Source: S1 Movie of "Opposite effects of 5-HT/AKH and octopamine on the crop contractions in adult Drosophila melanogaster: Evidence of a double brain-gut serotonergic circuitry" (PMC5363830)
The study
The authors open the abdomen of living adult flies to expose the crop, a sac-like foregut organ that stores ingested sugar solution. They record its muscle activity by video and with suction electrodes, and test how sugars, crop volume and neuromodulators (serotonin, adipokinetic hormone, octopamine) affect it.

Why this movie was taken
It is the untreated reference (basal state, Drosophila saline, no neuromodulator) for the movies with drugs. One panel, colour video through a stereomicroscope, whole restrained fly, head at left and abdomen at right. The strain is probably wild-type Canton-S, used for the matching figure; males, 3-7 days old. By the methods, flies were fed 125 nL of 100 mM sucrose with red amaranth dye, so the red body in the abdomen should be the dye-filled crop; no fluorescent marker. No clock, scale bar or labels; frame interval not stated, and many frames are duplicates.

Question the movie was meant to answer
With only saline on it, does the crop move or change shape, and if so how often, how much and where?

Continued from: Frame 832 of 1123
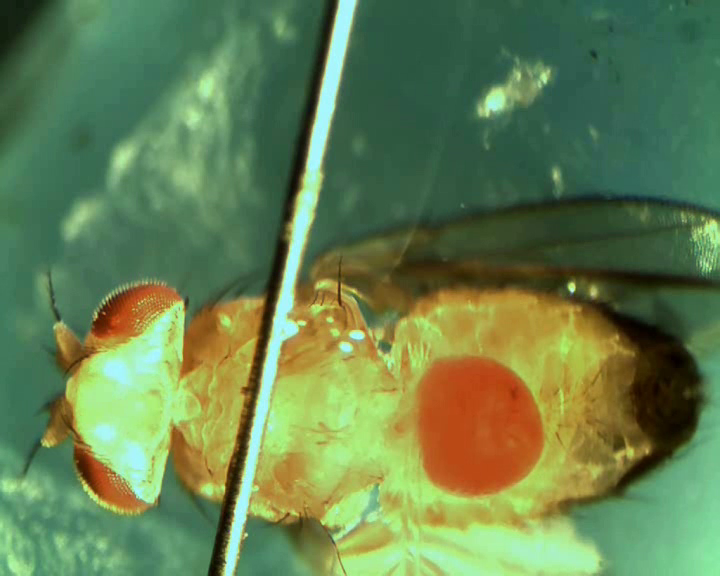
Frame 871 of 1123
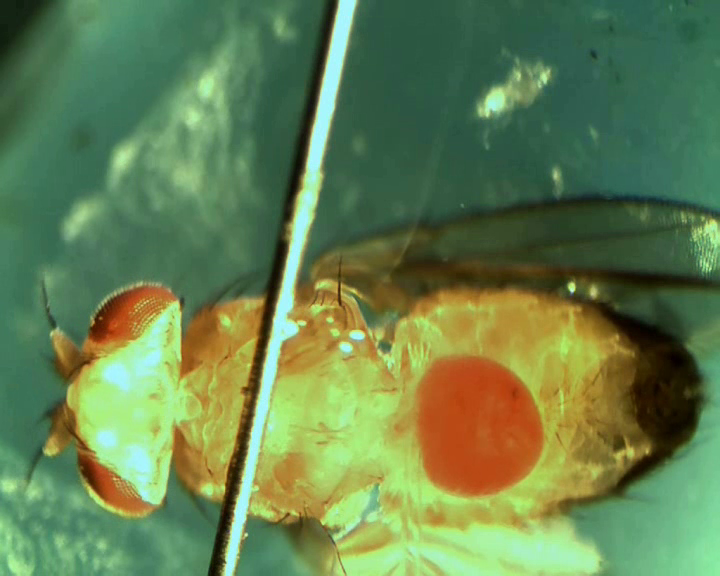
The crop muscles are nearly still through this interval. The sac keeps its rounded form, with length and width steady to about 1%, a dip of only about 2% at the rear-right margin near frame 863, and no dye moving toward the duct. After the run of alternating squeezes the wall has paused again and simply contains its sugar load, though deeper duct activity could be missed.

The fly completes the head pulse that was beginning at 832. The lobes are fully out at 839, and by 845 the frons has drawn back while a blurred tan structure remains in front of it, over the left antennal base. That structure is less advanced than the lobes were and differs from them in tint, so it slightly favors a separate part, perhaps a proboscis folding last. The ocellar marks sharpen only by 858-865.

Between 865 and 871 the whole head turns slightly to the fly's left, eyes and antennae together. This is probably a neck-muscle movement, distinct from the inflation, and the crop does not respond.

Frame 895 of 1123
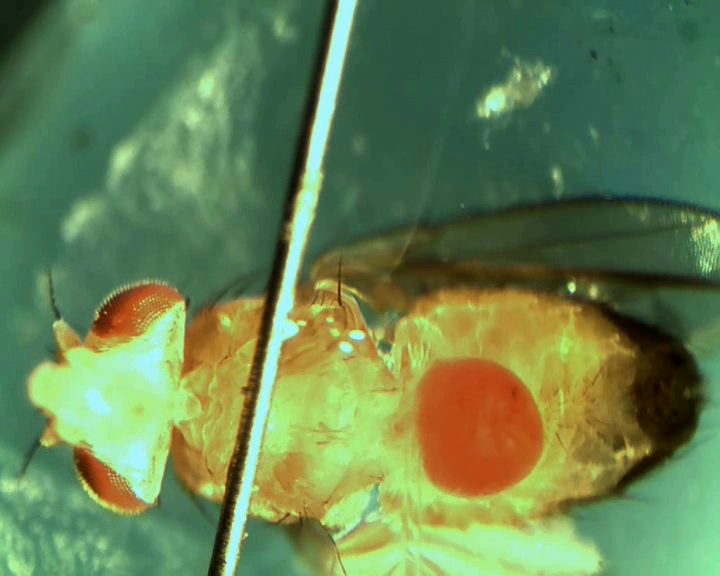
The fly drives another head-inflation pulse after an unusually long pause, and the crop wall makes a small squeeze on the fly's right. The frons rests with sharp ocellar marks through frame 887, swells by 891 and projects fully by 895, about 56 frames after the peak at 839, compared with 28-46 before. If these bursts come from body muscles pushing hemolymph forward, their drive is intermittent rather than clock-like, since the rise itself stays fast. A soft tan tip leads at 891, and by 895 it is a sharp, tan-rimmed lobe continuous with the pale frons. One unfolding membrane is the simpler reading, but a proboscis underneath is not excluded. The head also swings slightly back toward the fly's right, probably by neck muscles.

The crop's front-right margin draws in by about 5-6% of the sac's radius by 891-895, changing total width by only about 1%. This resembles the earlier, larger squeezes on that side, so weak local contraction is the likely cause, although it coincides with the head pulse. The dyed area is otherwise steady, with no constriction crossing the sac and no dye moving forward, so the wall still holds its load in saline.

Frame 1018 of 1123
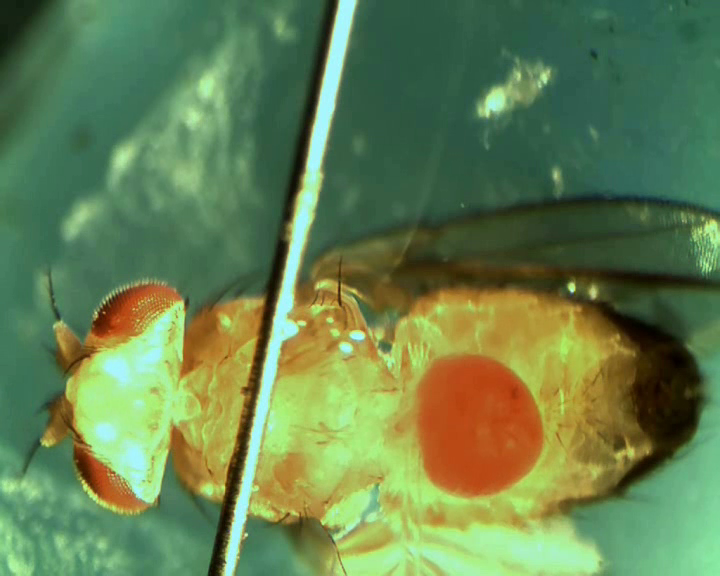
The crop wall relaxes on the fly's right, rests for a long stretch, and then makes a weak squeeze on the left. The front-right margin that was drawn in at frame 895 has rounded out by about 910, and the sac then keeps a steady outline until about 985. Near 998 the left margin draws in by about 5% of the radius, narrowing the sac by about 2%, and recovers by 1015. This is the second long pause in squeezing, so the wall's activity in saline comes in bouts. With no dye moving forward, the wall still holds its sugar load.

The fly makes two head pulses, one at about 943-949 and one at 977-985. In the second, the lobes are fully out at 982 and the frons is withdrawn by 987, while the ocellar marks re-emerge from 991 and are sharp by about 1005, again a fast pressure loss followed by slower settling. No tan tip is left in front at 987, so this collapse gives no support for a separate proboscis folding last. The frons then rests through 1018. The crop margins move by less than 1% during the pulse at 943, so a head pulse alone does not deform the sac.

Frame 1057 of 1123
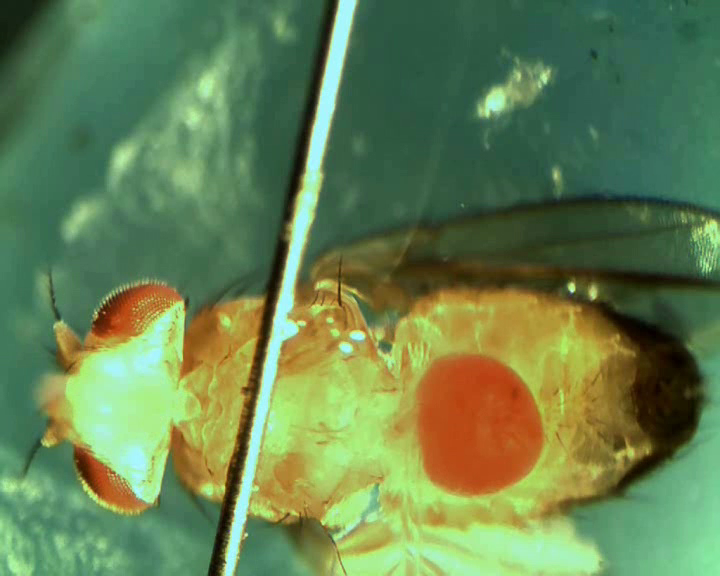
The crop wall contracts clearly again on the fly's left. The margin draws in from about frame 1025 to 1049, deepest near 1035, by about 10% of the sac's radius, and the sac is about 4% narrower at that point. The dent passes from the rear-left to the front-left over a few frames and then rounds out, the same pattern as in earlier bouts. The surrounding tissue stays still, so body movement or roll does not explain it. No dye moves forward, and the sac ends with its sugar load apparently unchanged.

The fly drives one full head pulse and begins another, about 32 frames after the first peak. The lobes are fully out at frame 1025, collapse through 1031 and are gone by 1037, then the ocellar marks sharpen by 1051, again a fast withdrawal and slower settling. The crop squeeze overlaps the head collapse, but its deepest point comes after the frons has started to withdraw. At 1057 a soft tan structure projects between the antennae while the pale frons margin stays sharp at its resting position. This makes the single-membrane reading I preferred at frame 895 less secure: a lower part, possibly the proboscis, may extend before the frons swells, though blended video frames could give the same ghost.

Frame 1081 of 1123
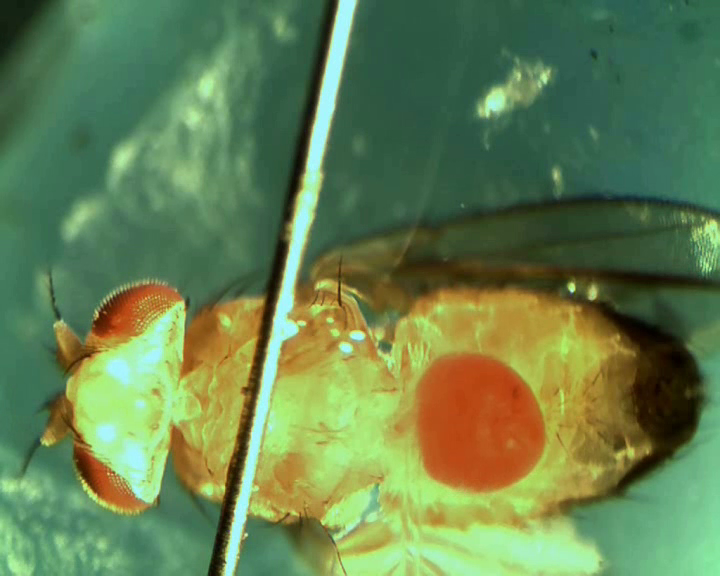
The crop muscles make another squeeze on the fly's left. The margin draws in from about frame 1071, deepest near 1078, by about 8% of the sac's radius, leaving the sac about 5% narrower, and at 1081 it is only partly relaxed. The squeeze comes roughly 42 frames after the last, so the beat of this bout continues. The dent again reaches the front-left later than the rear-left. With the dyed area steady to about 1% and no dye moving forward, the wall still holds its sugar load.

The fly finishes the head pulse that was starting at frame 1057. The lobes are fully out by 1061, about 36 frames after the last peak, and have withdrawn by 1069. The ocellar marks return from 1073 and are sharp by 1081, again a quick collapse and slower settling. One ocellar mark sits clearly forward of its resting place at 1061, so the top of the head itself is displaced, as expected if hemolymph pressure stretches soft frontal cuticle. The tan tip at 1065 lies almost exactly where the pale lobe's end was at 1061, so the two are probably one structure. A blended video frame could explain its tint, though the shorter tan tip at 1057 still leaves room for a proboscis below. The crop squeeze begins only as the frons is withdrawn, so it is not driven by the inflation.

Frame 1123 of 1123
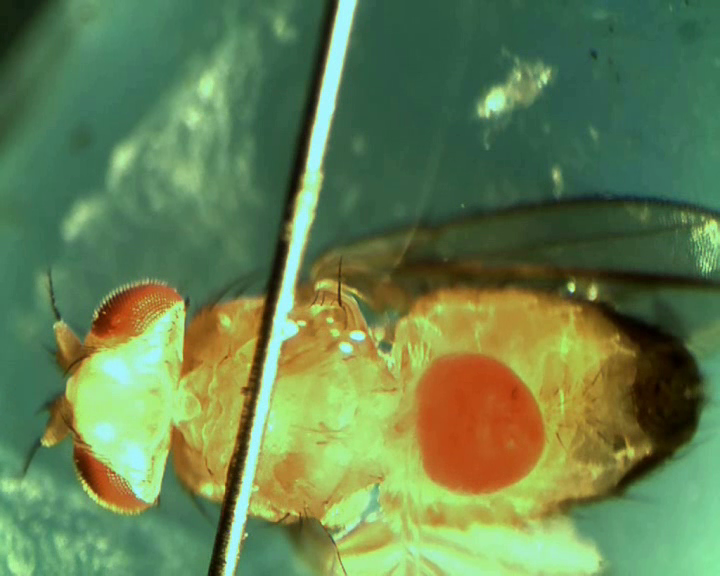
The crop wall makes one last squeeze, while the fly drives one more head pulse and probably begins another. The left margin, relaxed by about frame 1091, draws in again from 1103, deepest near 1110, by about 10% of the sac's radius, narrowing the sac by about 6%. The dent passes toward the front-left by about 1116, and the wall has nearly rounded out at 1123. The frons is flat at frame 1088, its lobes are fully out at 1095, 34 frames after the last peak, and it is withdrawn by 1109. The ocellar marks are still faint then and sharp by 1116. They blur again at 1123 with the frons flat, probably as hemolymph pressure starts to rise. At 1102 a translucent tan tip reaches about as far as the lobe did at 1095, which fits one structure seen through blended frames, though a proboscis remains possible.

Over the whole movie in saline, the crop squeezed in bouts: about nineteen squeezes on the fly's left and about nine on the right or front-right, spaced mostly 30-50 frames apart on the left within a bout and separated by long pauses. They were local, at most about 16% of the radius or 8% in width, and some travelled along the margin. No dye was seen to leave. Deeper duct activity cannot be judged from this view.

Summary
The crop stores sugar solution behind an absorption-resistant cuticle lining, and visceral muscle in its wall can squeeze the contents toward the duct. Here, in saline, the filled crop contracts spontaneously in bouts. The margin on the fly's left draws in and rounds out about every 38 frames from frame 19 to 237 (the first is weak), with another squeeze near 308. It pauses from about 360 to 545, squeezes again every 30-50 frames from 550 to 783, rests, and resumes from about 998 to 1110. The right or front-right margin contracts less often (near 217, 228, 289, 346, 713, 763, 791, 815, 895), sometimes alternating with the left. Many left-side dents travel from the rear-left toward the front-left within about ten frames, while the tissue around the sac stays still. These are therefore wall-muscle contractions, not roll. The dyed area stays within about 2%, so they mix or shift the sugar solution without visible emptying.

The head also moves vigorously: about 29 pulses, 28-56 frames apart, push pale tissue between the antennae and withdraw. Hemolymph pressure inflating soft frontal cuticle is my preferred reading. These pulses continue through the crop's pauses.

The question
Yes: with saline alone the crop contracts and changes shape, locally and intermittently. I count about nineteen squeezes on the left and about nine on the right or front-right in 1123 frames. Left-side squeezes indent the margin by 3-16% of the sac's radius, and the strongest narrow the whole sac by 7-8%; right-side ones mostly indent it by 5-10%, with a sharp notch of about 15% at the front-right near 217. Left-side squeezes are about 38 frames apart in the first bout and 30-50 later, with pauses of about 185 and 80 frames. I saw no constriction crossing the sac and no dye moving forward, so the volume was held as far as a top view can tell. Contractions per minute cannot be given because the frame interval is unknown; in blowflies the basal rate of the crop lobe is about 40 per minute [PMC3841069]. Duct or valve activity and sac depth are not visible. In the paper's other movies, the crop with serotonin deforms more often and more deeply, and with ketanserin it is nearly still, so this saline record lies between them.

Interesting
1. The contractions come in bouts, and the two sides can alternate. Isolated crops of a related fly contract spontaneously [PMC5681264] and a myogenic origin has been proposed in blowflies [PMC3841069], so a pacemaker in the muscle, gated by nerves or hormones, is my guess. Recording the crop nerve together with wall movement, or cutting the nerve, would test whether the pauses are neural.

2. The crop and head rhythms are separable. Early on they overlap, both near 38 frames, with most crop squeezes starting first, but the phase later drifts. In crop pauses the head pulses barely move the crop margins (about 1% of the radius or less). Head pulses also persist in the ketanserin movie while the crop is nearly still. A weak shared influence during the first bout cannot be excluded; longer recordings of both would test it.

3. The fly repeatedly protrudes the front of its head. The tissue covers the antennal bases and the ocellar marks shift forward, suggesting ptilinum-like inflation, which would be unusual at 3-7 days. I am moderately sure of inflation, but proboscis extension remains possible. A side-view movie of flies of known age would decide, as would silencing proboscis motor neurons. The two longest gaps between pulses, about 56 and 52 frames, surround and follow the only obvious head turn (about 865-880), so neck movement may interrupt the pulses, though one event could be chance.

